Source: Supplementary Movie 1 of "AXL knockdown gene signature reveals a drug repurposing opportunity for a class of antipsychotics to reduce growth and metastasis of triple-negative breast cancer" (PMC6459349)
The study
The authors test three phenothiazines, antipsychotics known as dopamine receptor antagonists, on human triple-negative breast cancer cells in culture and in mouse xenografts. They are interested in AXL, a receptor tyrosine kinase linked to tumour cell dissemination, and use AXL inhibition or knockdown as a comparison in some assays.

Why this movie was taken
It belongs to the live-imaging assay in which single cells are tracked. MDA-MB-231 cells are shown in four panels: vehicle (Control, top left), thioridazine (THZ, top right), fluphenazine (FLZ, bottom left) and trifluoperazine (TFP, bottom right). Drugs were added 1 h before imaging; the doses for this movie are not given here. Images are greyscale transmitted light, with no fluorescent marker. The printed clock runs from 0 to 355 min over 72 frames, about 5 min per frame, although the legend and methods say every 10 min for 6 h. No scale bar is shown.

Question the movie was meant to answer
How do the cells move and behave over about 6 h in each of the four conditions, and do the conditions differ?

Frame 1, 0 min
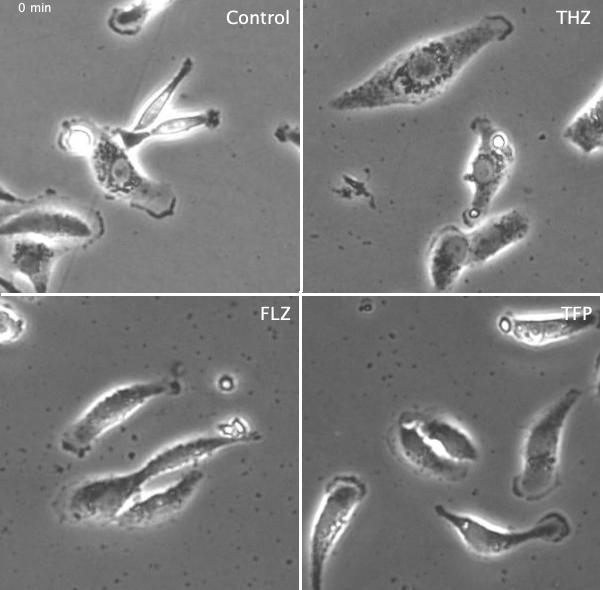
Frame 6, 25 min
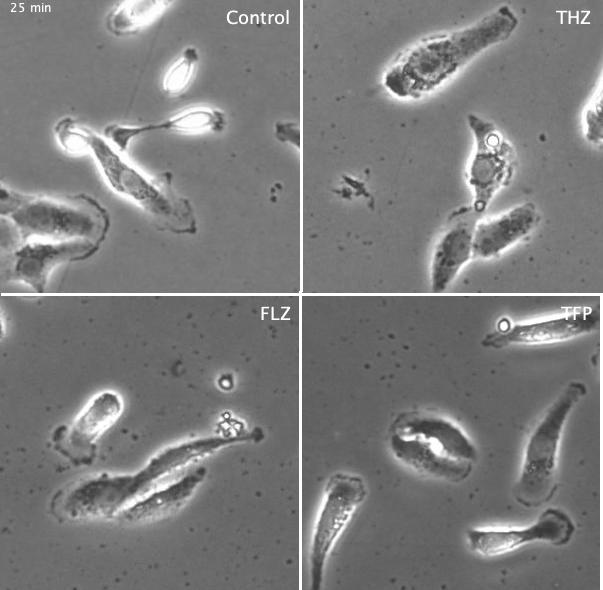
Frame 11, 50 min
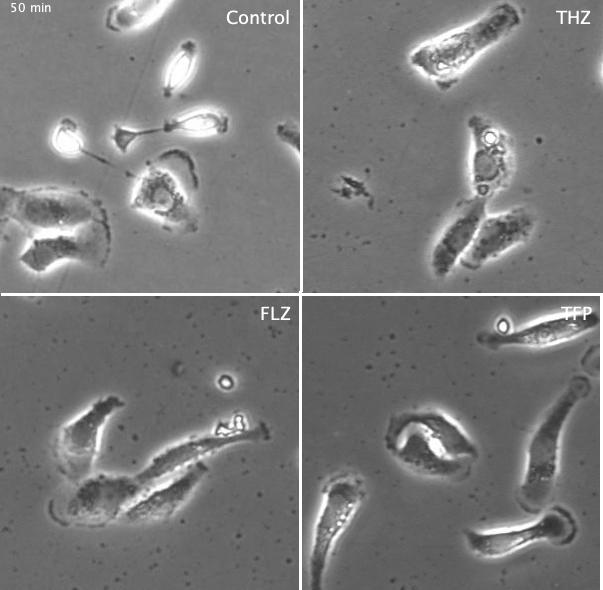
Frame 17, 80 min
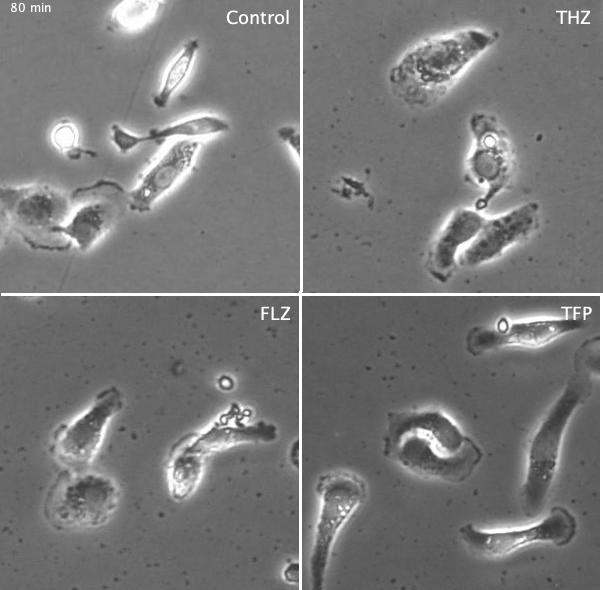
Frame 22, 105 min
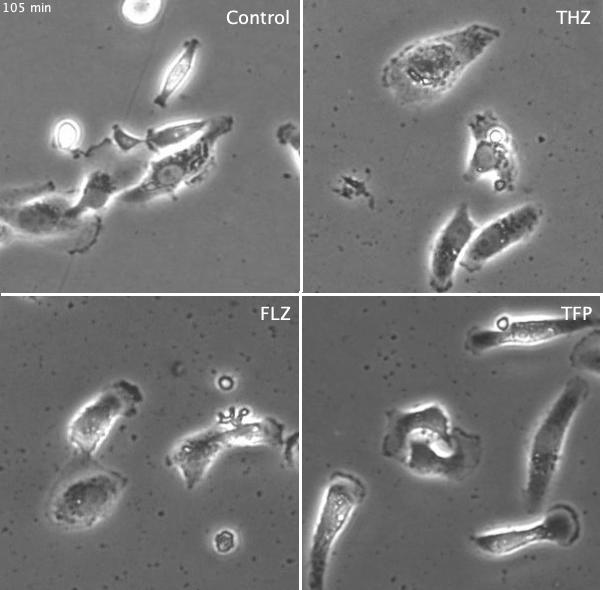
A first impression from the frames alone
The THZ cell swaps front and rear repeatedly but keeps the same body axis for 6 h. The frames show this cell retracting one end, spreading from it, withdrawing it and leading from it again, while its long axis stays on nearly the same diagonal. The turning control cell instead builds fronts at new angles. Polarity direction and polarity axis may therefore be separable: front identity flips while an axial memory persists. Inferred candidates are aligned stress fibres or microtubules, adhesions left at both ends, or a self-deposited matrix footprint that makes the old path easier to re-enter. The TFP lower-left cell also leaves and returns along roughly one line, but one or two cells cannot show that the drug causes this.

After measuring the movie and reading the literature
One cell reverses direction but keeps its axis
One drug-treated breast cancer cell shuttled back and forth along the same diagonal for six hours, but two of five cells measured in the movie turned to a new axis, and back-and-forth motion of this cell line is already known on narrow tracks.

The decisive tests come first: whether deposited matrix, adhesions or the cytoskeleton hold the axis cannot be tested in an unlabelled movie, and a drug effect cannot be tested with five cells. What can be tested is how general the behaviour is, and there the movie partly goes against the claim. The axis was kept in 3 of 5 measured cells, and kept while the leading end changed in 2 of 5.

The first reader's cell itself is described correctly. The THZ cell travels NE, SW, NE and SW, turning near frames 11, 20 and 41. Its long axis stays at 33 +/- 4 degrees for 355 minutes and its centroid spreads about eight times more along that axis than across it. A stricter mask agrees; a looser one wanders at the end, probably by leakage. Debris on the dish does not move.

An untreated spindle holds 62 +/- 5 degrees over frames 6-62. The right-hand TFP cell holds 72 +/- 3 degrees while its broad lamella moves from bottom to top. Two others do not hold. The FLZ cell turns about 30 degrees within five frames, before touching its neighbour. The control multipolar cell turns nearly 90 degrees between frames 6 and 17. Its turn is instructive: the tail thread parts, a lamella opens at the side, and the cell elongates anew. The THZ cell, in contrast, keeps a stub and fibre at its NE pole even at its shortest.

The best reading is therefore that the axis lasts while both poles remain attached and either can lead. This is inferred, and the FLZ cell shows that one surviving pole is not enough. Two-ended protrusion and spontaneous reversal are known for this cell line on fibronectin lanes.

A footprint remains possible. Off-axis SW fronts in frames 15-16 and 34-51 were followed by regrowth at the starting bearing, 92% inside the frame 1-6 outline against 52-61% if turned by 10 degrees. Epithelial cells do reverse at the edge of their own footprint. But this is one event in one cell, a fixed axis predicts much of it, and the repeated NE stop is clipped by the panel edge.

The source paper's text passages, Fig 2 and Supplementary Fig 2 give speed and tracks only. So direction and axis separate in two cells; "memory" is untested, and no claim is made for MDA-MB-231 cells or thioridazine in general. To decide, follow many isolated cells, score pole loss, and test whether cells that lost both poles regrow along the old outline with and without deposited fibronectin.

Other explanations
(1) Self-deposited footprint, about 15%, perhaps acting with the above. FOR: 92% of newly gained area lay on ground already covered, against 56% for an isotropic ring and 57-60% when turned +/-20 deg; the last SW regrowth was 92% inside the frame 1-6 outline, 61% if turned -10 and 52% if +10 deg; SW bearing returned from +5 +/- 8 to about -10 deg. AGAINST: one event in 1 cell; a fixed body axis predicts much of the overlap; 2 of 5 cells left their old line; NE stop clipped. Deciding test (matrix stain or knock-down) cannot be run here.
(2) Pre-existing line or gradient on the dish, about 5%. FOR: no stain excludes it. AGAINST: neighbours lie at other angles.
(3) Drug effect on axis keeping, about 4%. Cannot be tested: kept in 1 of 2 control cells and 2 of 3 treated cells. 
(4) Drift or mask artefact, under 1%: debris still, stricter mask agrees.

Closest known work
Nearest: PMC11062138 (opened by passages), review of 1D mesenchymal migration: MDA-MB-231 on fibronectin lanes have protrusions at both ends, oscillating states and spontaneous reversals; long-lasting rear protrusions favour reversal. Same line and same switching; there the lane sets the axis. What is left as new: one cell doing this on a dish with no described pattern.
PMC8257581 (opened by passages): MDCK and Caco2 cells lay footprints and reverse at their edge; milder in RPE1; 2D paths also affected. It is the model for the footprint rival; different cells.
PMC9395190 (opened by passages): oscillating contractile units at both ends of cells in cell-derived matrix; nucleus-free fragments reverse about every 36 min. Differs in 3D matrix.
PMC4886529 (abstract only): run and rest states on ring lanes. One search on phenothiazines and migration showed no axis study.

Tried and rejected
Texture masks of comparison cells leaked into neighbours and halos, so tips were read by hand or by eye. The rotated-gain test cannot separate a footprint from an internal axis. The NE stopping point was downgraded for panel-edge contact. My first draft set the turning control cell aside as being in contact with others; frame-by-frame views show it lost its axis around frames 8-13, with only a tail thread to a rounded cell, and contacted another cell after that, so it now counts against general axis keeping. The FLZ cell, left out at first, also counts against it. The TFP top and lower-right cells (axis SD 3.7 and 3.6 deg) were not counted because the former is cut by the measuring box and the latter touches a neighbour. The TFP lower-left cell leaves the field.

